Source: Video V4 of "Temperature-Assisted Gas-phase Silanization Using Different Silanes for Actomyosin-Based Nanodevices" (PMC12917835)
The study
The authors coat glass and a UV-curable hybrid polymer (Ormostamp) with silanes from the gas phase in a vacuum oven, and test the surfaces in in vitro motility assays using purified rabbit skeletal muscle proteins, without cells.

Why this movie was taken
It is part of testing a polymer substrate. A flat Ormostamp film coated with the fluorinated silane FOTCS forms the floor of a flow cell. It is incubated with heavy meromyosin (a myosin II motor fragment, unlabelled), BSA, then rhodamine-phalloidin-labelled actin filaments (bright), followed by assay solution containing 1 mM ATP. Single grey-scale panel, epifluorescence, 100x oil objective, 22 °C. The methods state 5 frames per second over 40 s, but this file has 100 frames, so its exact timing is uncertain. No clock or scale bar is printed.

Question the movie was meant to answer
How do the labelled actin filaments behave on this motor-coated surface, and do they move or stay in place?

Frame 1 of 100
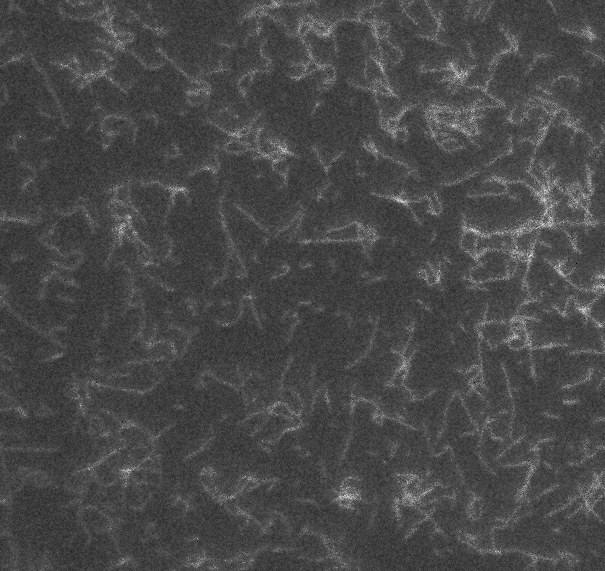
This is a stripped-down actomyosin motor: heavy meromyosin, the two-headed fragment of skeletal muscle myosin II, sits unlabelled on a fluorinated polymer floor, and only the actin filaments, stabilised and lit by rhodamine-phalloidin, can be seen. In working motility assays, each head binds actin, releases phosphate and ADP during its power stroke, then lets go when it binds fresh ATP; many heads acting in turn slide a filament lengthwise, typically at several micrometres per second. This depends on heads being adsorbed with their actin-binding and ATP-hydrolysing regions free and intact. Heads that bind actin but cannot cycle act as tethers, while too few heads let filaments drift off. The experiment tests which situation FOTCS-coated polymer creates.

At the start, the surface holds plenty of actin. Separate filaments, some straight and some bent, lie among brighter strands and knots where several filaments probably overlap or are bundled, most densely in the boxed region. So many filaments resolved along much of their length suggests they are held close to the surface, presumably by heavy meromyosin, though direct sticking to the coating is possible. Bends could record past sliding or simply how filaments landed. One frame cannot tell whether the motors are cycling; that needs displacement along filament paths.

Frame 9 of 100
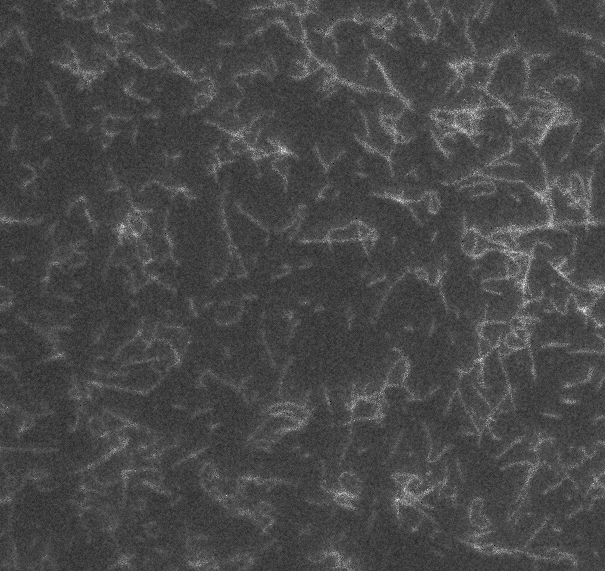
Some of the heavy meromyosin is cycling: a subset of actin filaments now slides lengthwise, so the coated floor holds working motors. The clearest case is a lone curved filament in the sparse middle area. It advances by roughly its own length, its tail following the path its front took, until its leading part reaches a small knot of filaments. Another filament near the top advances in a roughly opposite sense. Path-following in differing directions, beside stationary neighbours, argues against flow or free diffusion and fits each filament's polarity setting its direction over randomly placed heads.

Many other filaments hold their place and shape, including long straight ones, short ones and a hairpin-like strand. They are probably tethered by heads that bind but cannot cycle, or stuck directly to the coating; the movie cannot separate these. Some knots loosen or rearrange while others persist, so at least part of the clustering is probably mobile filaments crossing or buckling against pinned ones.

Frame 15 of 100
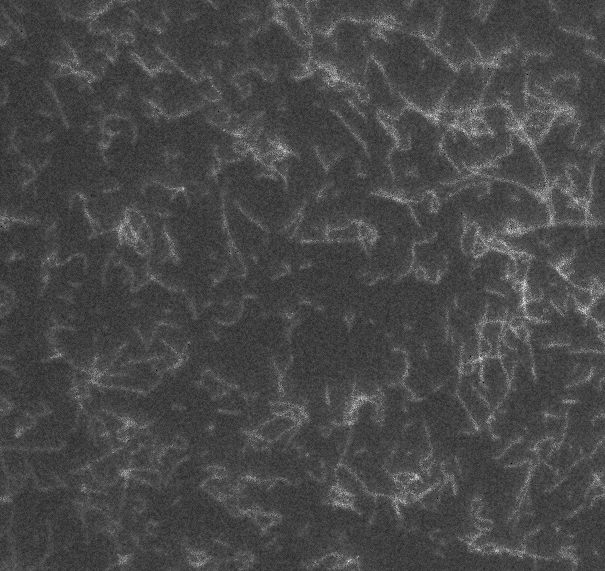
Some heavy meromyosin keeps cycling, and mobile actin filaments now pass into and out of the clusters. In the boxed region, one filament runs down its own diagonal until its front joins the dense mesh. Below the mesh, another strand extends from its crossing point into open floor, bending into a smooth arc. The lone filament that had reached the small knot is not caught there: its front turns sharply along the knot's near edge and runs off past it, while its tail is steadily drawn in behind. A second filament leaves the same knot in another direction, its rear detaching around frame 11. This strengthens the earlier idea that some knots are crossings of moving filaments rather than permanent tangles. The curved paths probably arise as a free front swings thermally before the next head captures it, though the sharp turn may also reflect contact with the knot.

The hairpin and the long filament beside it barely shift, as do many strands in the crowded network. Persistent attachment there, beside active sliding nearby, suggests that pinning varies locally, whether through non-cycling heads or direct sticking to the coating.

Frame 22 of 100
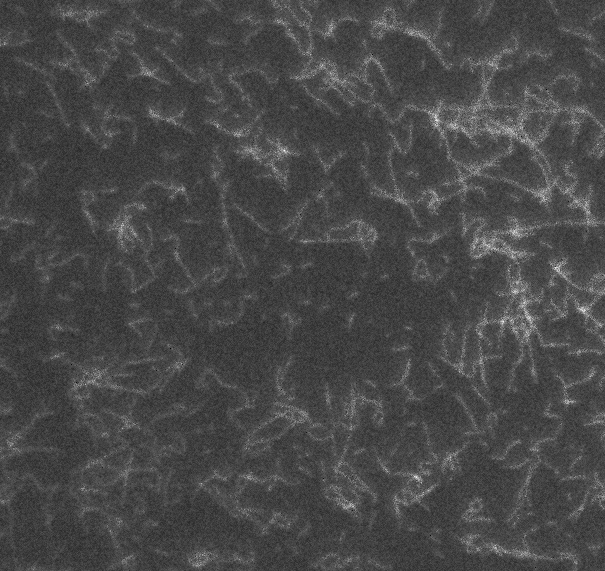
Heavy meromyosin is still sliding part of the actin while other filaments stay pinned, and the dense mesh shows both. Along its upper margin, a filament extends past the crowded strands and bends into clearer floor, mostly in the last few frames, so motors there can pull actin across other filaments. The mesh's lower fringe also rearranges: one arm of a V-shaped pair disappears and a new diagonal strand emerges below. Yet the long curved strand through the mesh and the straight strand beneath it largely hold their courses, as do the hairpin and its long neighbour.

Next to the mesh, an open, curled filament draws into a small ring. Probably its front is caught while heads behind keep pushing, so it buckles, though a free front curling onto its own path would look similar. In the lower middle, the arch-shaped knot opens into separate strands, further support for at least some knots being transient crossings.

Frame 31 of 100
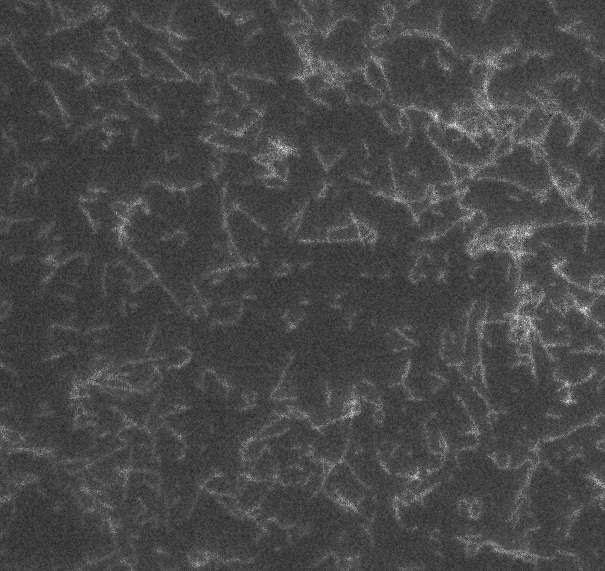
Heavy meromyosin keeps driving actin through and between the clusters. Beside the small knot left of the long pinned strand, a kinked filament lying just outside straightens and runs forward across open floor; by frame 31 a continuous, nearly straight line joins it to the knot. The knot has therefore probably fed out a mobile filament, or a second one following the first. In the lower middle, another strand extends from the opened arch toward its neighbouring knot.

Along the mesh's outer side, the thick curved strand straightens, shifts downward and splits into separate strands, so it was probably several filaments sharing a path. A vertical strand below the mesh first runs down until its front meets the lower cluster, then crumples into a wavy form. That order is what heads pushing actin against a caught front should produce, though sliding along a bent path is also possible.

The small ring noted earlier loosens, so that curling was not a permanent trap, while a loop low in the field stays put, changing shape. The hairpin's straight arm and its long neighbour remain held even as mobile filaments reshape around them.

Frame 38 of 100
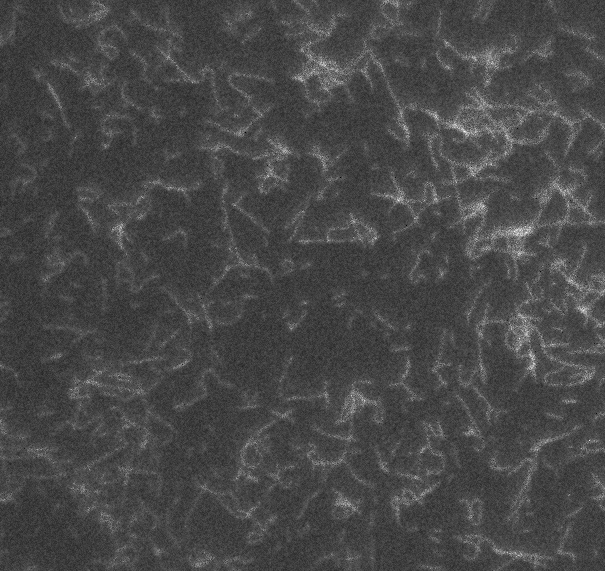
Cycling heads pull the long filament clear of the small left-hand knot. Around frame 34 the line divides where it crosses a small bent strand: the far part's tail then moves steadily along the diagonal, leaving bare floor, while the part nearest the knot fades. Either a second filament was following, or the filament broke; heavy meromyosin is known to fragment sliding actin (PMC4995457). The far part's front barely advances. It thickens into a bright tip around frames 35-36 as the tail closes up, so its front was probably obstructed while heads behind kept pushing.

At the mesh's upper edge, another filament extends into a long straight strand. On the outer side, the strands that had shared a path open further into a triangle, one arm now reaching the bright cluster. That cluster sharpens into a compact bar as its link to the knot below fades, probably because filaments slid in or out, though lost overlap would look similar.

Farther down, a strand is drawn into a narrow closed loop within a few frames. Probably its front turned back, or crossed a second filament.

The hairpin's straight arm and its long neighbour remain held, but strands at the neighbour's foot splay apart, so pinning is specific to individual filaments even where they touch.

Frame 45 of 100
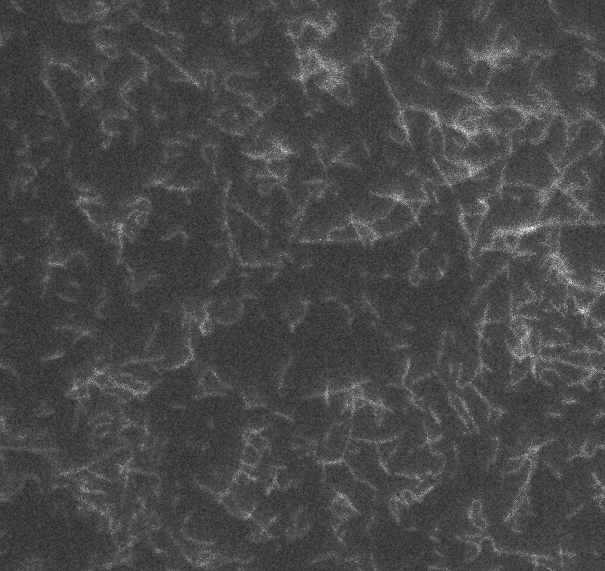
Heavy meromyosin keeps moving actin through the mesh and along existing strands. From the mesh's lower edge, a filament slides downward into the gap and reaches the left end of the bright bar, forming a sharp V with the strand beside it. The mesh's rounded lower margin becomes more angular, probably as strands slide out or are pulled taut against pinned points. The bar, earlier compact, becomes one arm of a long, nearly straight path, so filaments there are probably sliding past each other rather than locked together.

In the left half, two mobile strands converge: the filament that left the small knot crumples at its front, while another turns sharply upward to meet it. Knots can thus form as well as dissolve, probably through collision or a pinned front.

The hairpin's straight arm and its long neighbour still hold, though a strand at the neighbour's foot swings or slides outward and curves up.

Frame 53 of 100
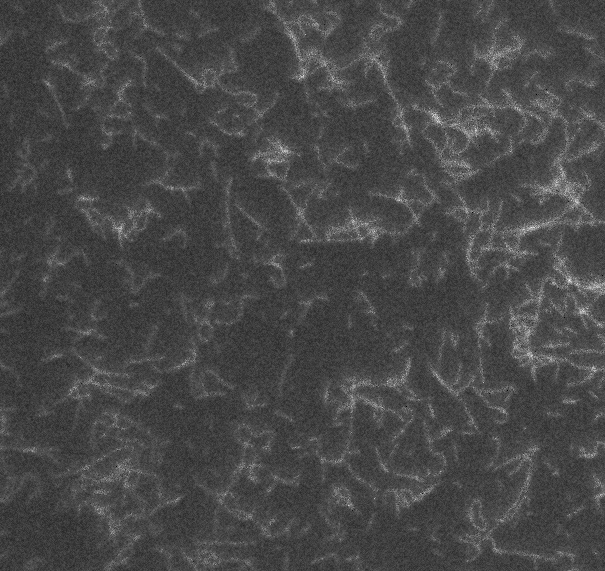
Heavy meromyosin continues to draw actin out of clusters and along new routes, so motility persists without a general arrest. In the crowded area, a straight filament grows steadily out of the bright bundle and reaches the knot below, re-forming the connection that faded earlier. The sharp V by the bar opens into a curved strand with several short crossing strands, so its shape was not locked.

From the compact knot near the centre, another filament runs diagonally until it meets the end of the straight horizontal strand, which keeps its course. Low on that side, a paired strand lengthens into an arc that joins a knot, probably as one filament slides past its partner.

At the top, a crumpled cluster gives way to a straight strand within the last few frames; heads may have pulled slack actin taut, or a new filament may have slid in.

The long neighbour stays held while the strand at its foot leaves, ending as a small hook. The hairpin's straight arm also holds.

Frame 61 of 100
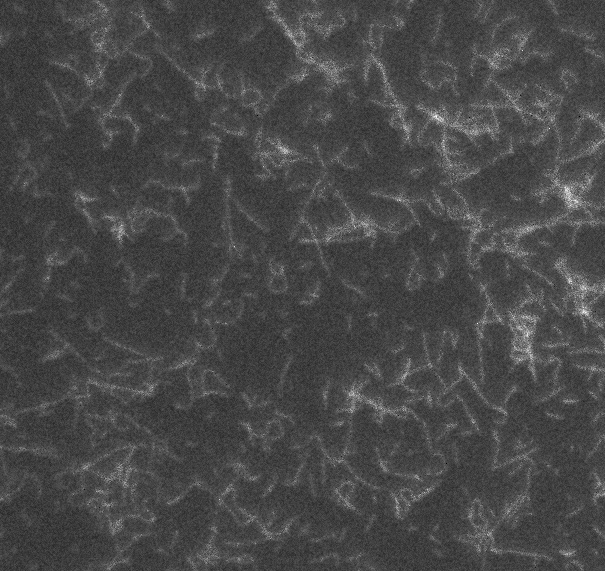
Heavy meromyosin still slides actin, and filaments are now seen passing right through bridges between clusters. In the boxed area, a curved strand extends from the bundle's lower edge across open floor and reaches the vertical strand below by frames 57-58. Its front then turns toward the neighbouring cluster, and by frames 60-61 its tail parts from the bundle, so this bridge was one filament in transit. Beside it, the straight filament that had linked the bright bundle to the open triangular cluster lets go of the bundle and draws into the cluster, which closes into a dense block. Incoming actin therefore explains at least part of the packing.

The diagonal filament that had met the end of the straight horizontal strand probably crosses it: late in the interval a strand lies beyond it on the same line. The horizontal strand keeps its course, so filaments can cross without either being trapped. On the left, another filament extends outward from a knot as a long strand.

At the foot of the long neighbour, the small hook closes into a ring, consistent with a caught front buckling or a free one curling. The neighbour and the hairpin's straight arm remain held, so these attachments outlast many rearrangements around them.

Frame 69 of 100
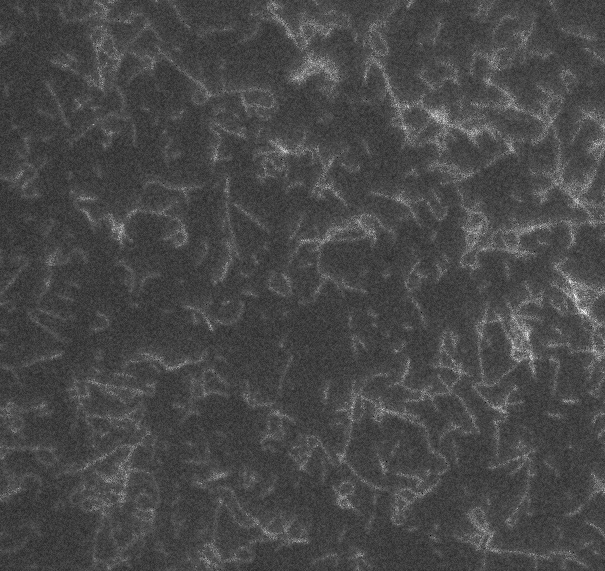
Heavy meromyosin keeps cycling, and links between actin clusters prove short-lived. The curved bridge, already parted from the bundle, clears the open floor early in the interval: its front lengthens past the vertical strand toward the dense block as its rear fades. It therefore slid forward across the gap rather than being drawn back. The bundle's near end then packs and rounds into a loop, after a small ring beside it has vanished; probably that ring's filament slid in, though overlap of existing strands could look similar.

The clearest motor-driven run is a short, nearly straight filament that glides lengthwise across open floor, by more than half its own length in about five frames, until it meets a small loop. Near the centre, the filament thought to cross the horizontal strand now curves away on its far side, strengthening that reading.

Clusters change in opposite ways: the bright knot at the field's edge loosens into crossing strands, while one near the top separates from its long strand and becomes compact. Long straight filaments left of centre still hold, so local pinning continues alongside active sliding.

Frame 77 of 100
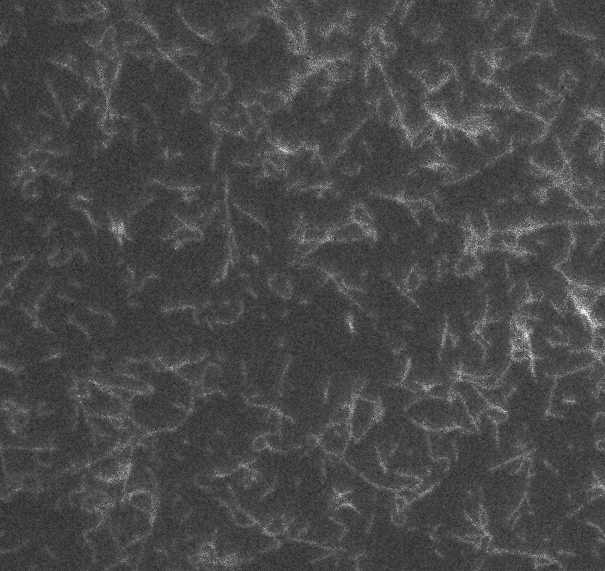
Heavy meromyosin still drives sliding, and a cluster that packed earlier has now released actin. The compact cluster near the top sends a curved strand down and outward, mostly from mid-interval, so its packing was not a permanent trap. In the lower left, a filament curves down out of the strands above a crowded patch and advances across open floor; late in the interval its tip meets a strand extending from the patch, and the two close into one smooth arc. Actin thus moves toward that crowd as well as out of it.

In the boxed area, the straight vertical strand beside the dense block shortens into a wavy form. Heads probably keep pushing it against a pinned point, although part of it may have slid into the neighbouring network. The rounded network above it opens into separate upward prongs, so its loop was not locked.

At the bright left-hand knot, the arched strand parts from it before mid-interval and is drawn into a crumpled remnant, but the knot itself stays. One site can therefore hold some filaments and release others. The long pinned filament and its short straight neighbour left of centre still hold.

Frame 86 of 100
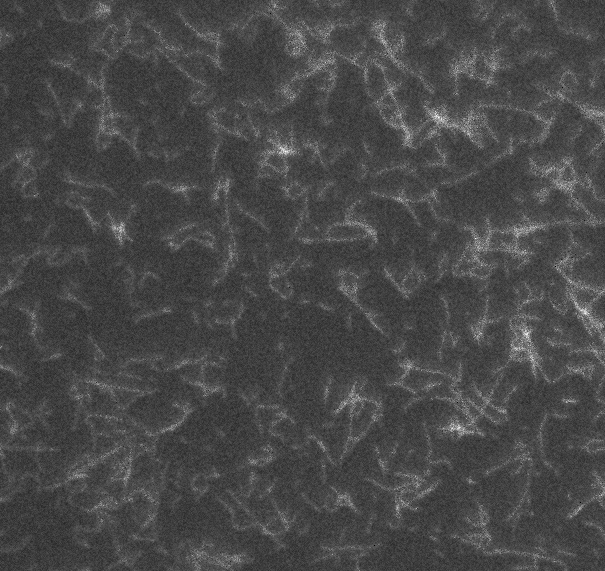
Heavy meromyosin still slides actin through clusters, with no general slowing evident. In the boxed area, the diagonal filament in open floor travels up its own line, reaches the long straight strand within a few frames and apparently curls along it, making a looped, ladder-like outline. Below the bright cluster, a short strand steadily extends sideways into a long arc, so that cluster too is probably releasing a mobile filament.

At the hairpin, loose strands and a small upper loop clear away, leaving a smooth half-loop on the same straight arm that has been there from the start. The arm therefore stayed pinned while mobile filaments crossed and left it. Nearer the centre, a diagonal strand runs straight into clearer floor late in the interval.

In the lower half, a long arc withdraws early toward its knot, while another curved strand packs into a bright knot, as expected if its front is caught while heads behind keep pushing. Overlap with an arriving filament could look similar. The long pinned filament and its short neighbour left of centre still hold.

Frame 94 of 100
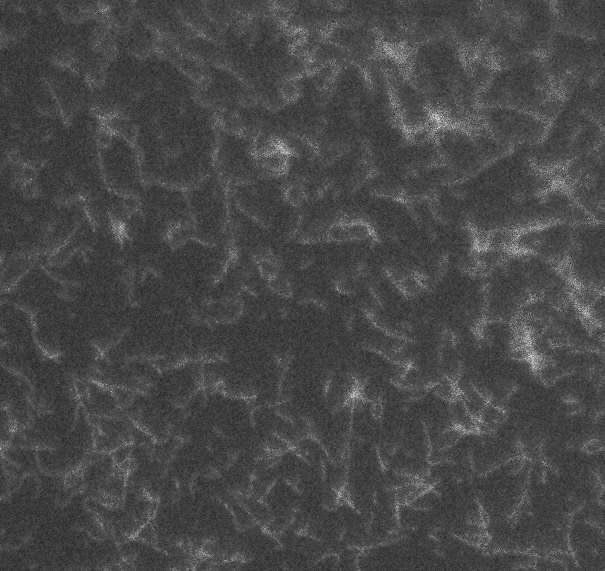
Heavy meromyosin still slides actin near the end of the recording, so ATP-driven motility persists beside pinning. The clearest run is the diagonal filament near the centre: its tail leaves the small looped knot by late in the interval as its front bends into open floor. In the upper left, curved strands grow down out of a knot, probably mobile filaments leaving it.

In the boxed area, the looped, ladder-like outline resolves into a straight strand by mid-interval. The filament there was therefore not locked in, and probably slid off or was pulled taut. The looser loops of the cluster below pack into a thick fork. In the lower centre, a triangular loop closes early into a compact knot with a straight stem, as expected if filaments are drawn in against a pinned point.

The long pinned filament and its short neighbour still hold. The final frame loses focus, especially in the upper half, so fading there need not mean actin detached.

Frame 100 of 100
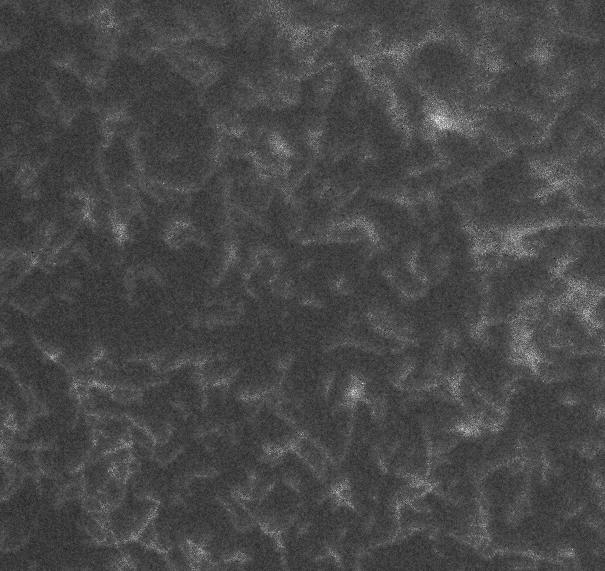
Heavy meromyosin is still cycling at the end of the recording, most clearly in the lower half, where the blur is slightly milder. At the lower right, the upright part of a bent filament drains away within about two frames where it meets the strand below, and actin builds into a bright patch there, as expected if it slides in and stalls. Nearby, a side strand bends down until it joins a short upright one, together making a tall arch. On the left, another bent filament mostly holds while its front thickens, then in the last frames parts from its rear as a faint thread reaches the strands beyond; that motion is less certain.

In the boxed area, a small tangle gradually opens into a U with a free prong, so it was not fully locked. The hairpin's half-loop keeps its shape and its arm stays in line. The long pinned filament also keeps its course, though blur makes its fading unreliable as evidence of release.

Overall, the coated polymer supports ATP-driven sliding alongside persistent pinning, with knots that form and dissolve. The movie shows both behaviours but not whether pinning comes from non-cycling heads or direct sticking, and uncertain timing prevents a reliable speed.

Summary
Heavy meromyosin on the fluorinated polymer grips actin, swings through a power stroke and releases on binding ATP; many heads acting in turn slide filaments lengthwise. Frame numbers serve as times, because the frame interval is uncertain. At frame 1, actin already covers the surface as separate filaments, bundles and knots. By frame 9, a lone filament follows its own path while its neighbours stay still, so some heads are cycling. Through frames 15-53, mobile filaments leave, cross and join clusters; around frame 31 a line of actin runs out from the small left-hand knot and pulls clear. Between frames 53 and 94, clusters both pack and release actin. One filament bridges from a bundle and slides on (57-64), and another glides freely until it meets a loop (64-69). Turnover stays steady: about 70% of the bright filament pattern survives any eight frames, early or late. After 80 frames about 45% still overlaps, against about 17% by chance. Much actin is therefore probably tethered, by non-cycling heads or by sticking to the coating, beside working motors. No general arrest is seen; focus fades from about frame 93.

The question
The filaments do both: some slide on the motor-coated surface and others stay in place. The movie answers this clearly in qualitative terms. Motion along filament paths, in differing directions beside stationary neighbours, appears by frame 9, and in the free glide (64-69) and the diagonal run (86-94). Pinning shows in the hairpin's straight arm, which keeps one line from frame 1 to the end despite late blur, and in the upper course of its long neighbour. The movie only partly answers how well the surface works: crowding and uncertain timing prevent a reliable speed or mobile fraction. The paper's other recordings show sparser filaments, many of them moving, but with different densities and unconfirmed timing they cannot rank the surfaces.

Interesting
1. Pinning is durable yet selective. The hairpin's arm holds throughout while strands cross it (61-77) and leave, and the long neighbour keeps its upper course while its foot changes. Fairly sure of the persistence, not of its cause. Test: block non-cycling heads with unlabelled actin, which raised the motile fraction in similar assays (PMC6494787), and image actin on coated, BSA-blocked polymer without heavy meromyosin. Pinning that survives without motors would point to the coating.

2. Clusters act as temporary traffic jams. A filament leaves one bundle and enters the neighbouring cluster as it packs (53-61), and another cluster that had packed later releases actin (77). Collisions with pinned actin could cause this. Fairly sure of the turnover, less of the cause. Test: lower the actin density and mix two filament colours.

3. Some filaments crumple, thicken at the front or curl into rings. A vertical strand crumples only after its front meets a cluster (23-31), and a long filament's tip thickens as its tail closes up (35-36). These favour heads pushing against a caught front; the rings remain ambiguous. Test: mark filament ends, image faster and vary motor density; buckling should begin behind a stationary front.

